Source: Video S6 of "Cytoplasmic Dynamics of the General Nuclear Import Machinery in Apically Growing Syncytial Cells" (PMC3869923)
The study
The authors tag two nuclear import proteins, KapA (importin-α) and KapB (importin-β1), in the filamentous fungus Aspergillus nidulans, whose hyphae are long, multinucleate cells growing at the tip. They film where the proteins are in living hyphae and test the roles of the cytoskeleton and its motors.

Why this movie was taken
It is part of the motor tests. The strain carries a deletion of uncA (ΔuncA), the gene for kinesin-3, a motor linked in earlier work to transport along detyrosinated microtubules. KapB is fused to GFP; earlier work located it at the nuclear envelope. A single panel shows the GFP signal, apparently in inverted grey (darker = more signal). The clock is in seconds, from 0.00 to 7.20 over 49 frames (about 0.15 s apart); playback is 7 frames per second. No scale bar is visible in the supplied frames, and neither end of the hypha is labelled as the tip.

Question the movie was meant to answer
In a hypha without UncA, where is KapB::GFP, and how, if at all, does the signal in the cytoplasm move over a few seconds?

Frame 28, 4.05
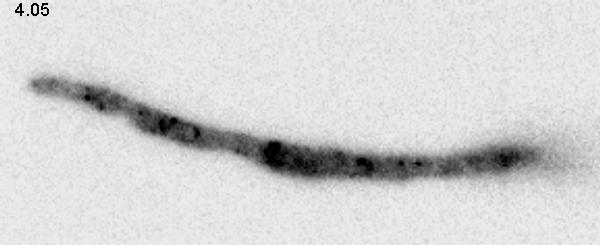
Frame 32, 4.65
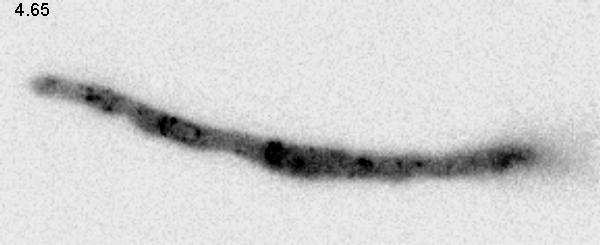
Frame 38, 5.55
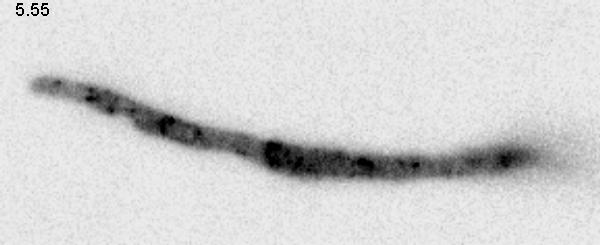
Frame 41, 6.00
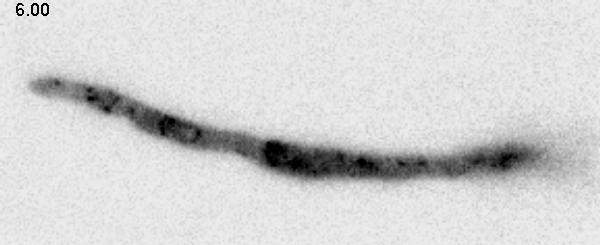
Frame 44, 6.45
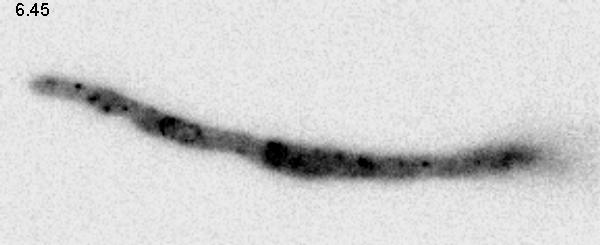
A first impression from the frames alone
Two separated KapB structures seem to start inward and turn back at nearly the same times. Seen: after about 4.20 s both spots move away from the narrow end, both reach their farthest point near 5.25 s, and both then slip back. Other cluster spots between them barely move, so whole-cell drift or simple plug flow explains this poorly. The notes treat the two as parallel but separate events. Inference: both could be attached to one element that is itself shifting, such as a sliding or bending microtubule or a pulled membrane tubule, rather than each having its own motor. That would let a kinesin-3-deleted hypha move KapB passively. Chance coincidence of two tracks is a serious alternative, and the faint spot is near the noise.

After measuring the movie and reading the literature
Two spots turn together, possibly by chance
In one fungal filament two import-protein spots turn round in the same 0.15-second frame, but they travel different distances and then part ways, so a rigid shared carrier is ruled out for this pair and chance explains the match well enough.

The test that would decide this, many hyphae with labelled microtubules or ER, cannot be run: there is one movie of KapB in ΔuncA, one hypha and one shared turn. What follows is about that event only.

Seen: the faint tip spot and the lowest cluster spot turn at fitted frames 35.7 and 35.6. The mean of three static structures moves under 2 px, so it is not drift. The claimed shared start is not secure, because two faint tip spots coexist before frame 32 and the onset shifts by several frames with the path chosen.

A rigid common carrier is ruled out for this pair. On automatic tracks alone the gap goes from 48 to 63 px between frames 40 and 48, as the lower spot stops and moves inward while the tip spot continues outward. A flexible or indirect link is not excluded: velocities correlate at 0.92 over frames 28-39, but five of those twelve tip positions were chosen by hand. With automatic positions only, frames 33-48, the correlation is 0.09.

The coincidence is weak evidence. On the refined path 8% of time shifts match as well, on the automatic path 24%. Block shuffles match in 7% of trials for this spot and 42% for any of three, and the pair was chosen after viewing. Near-coincident turns are common: five pairs of turns among five tracked spots fall within one frame, most in opposite senses. Against my reading, 7% is suggestive, and a third spot correlates with the tip spot (0.68 in frames 33-48; 4 of 49 shifts as high), which would suit a diffuse common disturbance. I put independent stop-start motion with a chance match at 75% and flexible coupling at 18%. Which motors, if any, act is untested.

The authors' Fig 7C kymograph of this hypha runs in the opposite time order to the movie, and its still matches the last frame. The movie is probably the reversed one: its signal rises overall with a bright last frame, whereas all five other movies dim. But only four of six regions rise, the tip is flat and one falls, so I hold this at 90%. Reversal preserves the shared turn and swaps directions: inward creep, then a faster tipward run.

The paper plots both traces and describes erratic, short-distance displacement; the passages read do not discuss coordination. The nearest opened work, in Ustilago, found peroxisomes rarely moving with bending microtubules. S1 and S5 gave no clear second pair by eye.

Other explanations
1. Both spots fixed to one rigid shifting element: about 2%. For: shared turn. Against: the gap changes by 15 px even on automatic tracks.
2. Elastic, bending, transient or indirect coupling (flexible microtubule, membrane tubule, local cytoplasmic pulse): about 18%. For: shared turn, 0.92 over 12 frames, third spot also correlated. Against: divergence after frame 40, 0.09 on automatic-only frames 33-48, little movement of spots between. The deciding test, two-colour imaging over many hyphae, cannot be run here.
3. Drift, focus or frame artefact: under 2% (static structures within 2 px).
4. Tracking error: about 3% for the turn, but substantial for the start.
Separate from these: movie and published kymograph run in opposite time orders (about 97%, matched by eye on several traces). That the movie is the reversed one: about 90%. For: overall rise and bright last frame, while all 5 other movies dim. Against: 1 of 6 regions falls and the tip is flat, so focus change or movement could contribute. Reversal keeps the coincidence and swaps directions.

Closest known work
Nearest opened: PMC4895713 (passages). Same: spots in a fungal hypha that could be carried by bending microtubules. Differs: Ustilago maydis, peroxisomes; joint movement with bending microtubules was rare (1.71%); paired spots were not examined. What is left as new: only the shared turn of two KapB spots, one event, unproven as a link.
PMC3869923 (opened, source): plots both traces, does not discuss coordination.
PMC13015778 (passages): review of cargo moving with microtubules.
PMC3282709 (passages): UncA track preference; no paired turning found in those passages.
Kulic et al. 2008, PMC2481308: could not be opened; known only through citation in checks, which credit microtubule motion with driving peroxisomes in fly cells.
PMC9452499 and PMC10662051 (abstract openings only): motor cargo with reversals.

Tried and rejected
Rigid common carrier (separation). Drift. Noise as the source of the tip spot (background and early-frame tracking). Velocity correlation as proof of a link (shifts, block shuffles, automatic-only window). A repeat in S1 or S5 (by eye). Brightness as sole proof of reversed playback: regions disagree (4 of 6 rise), so it now rests mainly on the kymograph. Earlier brightness runs failed or were empty for S5 and S3 and were redone; S4 was remeasured on its GFP panel alone.

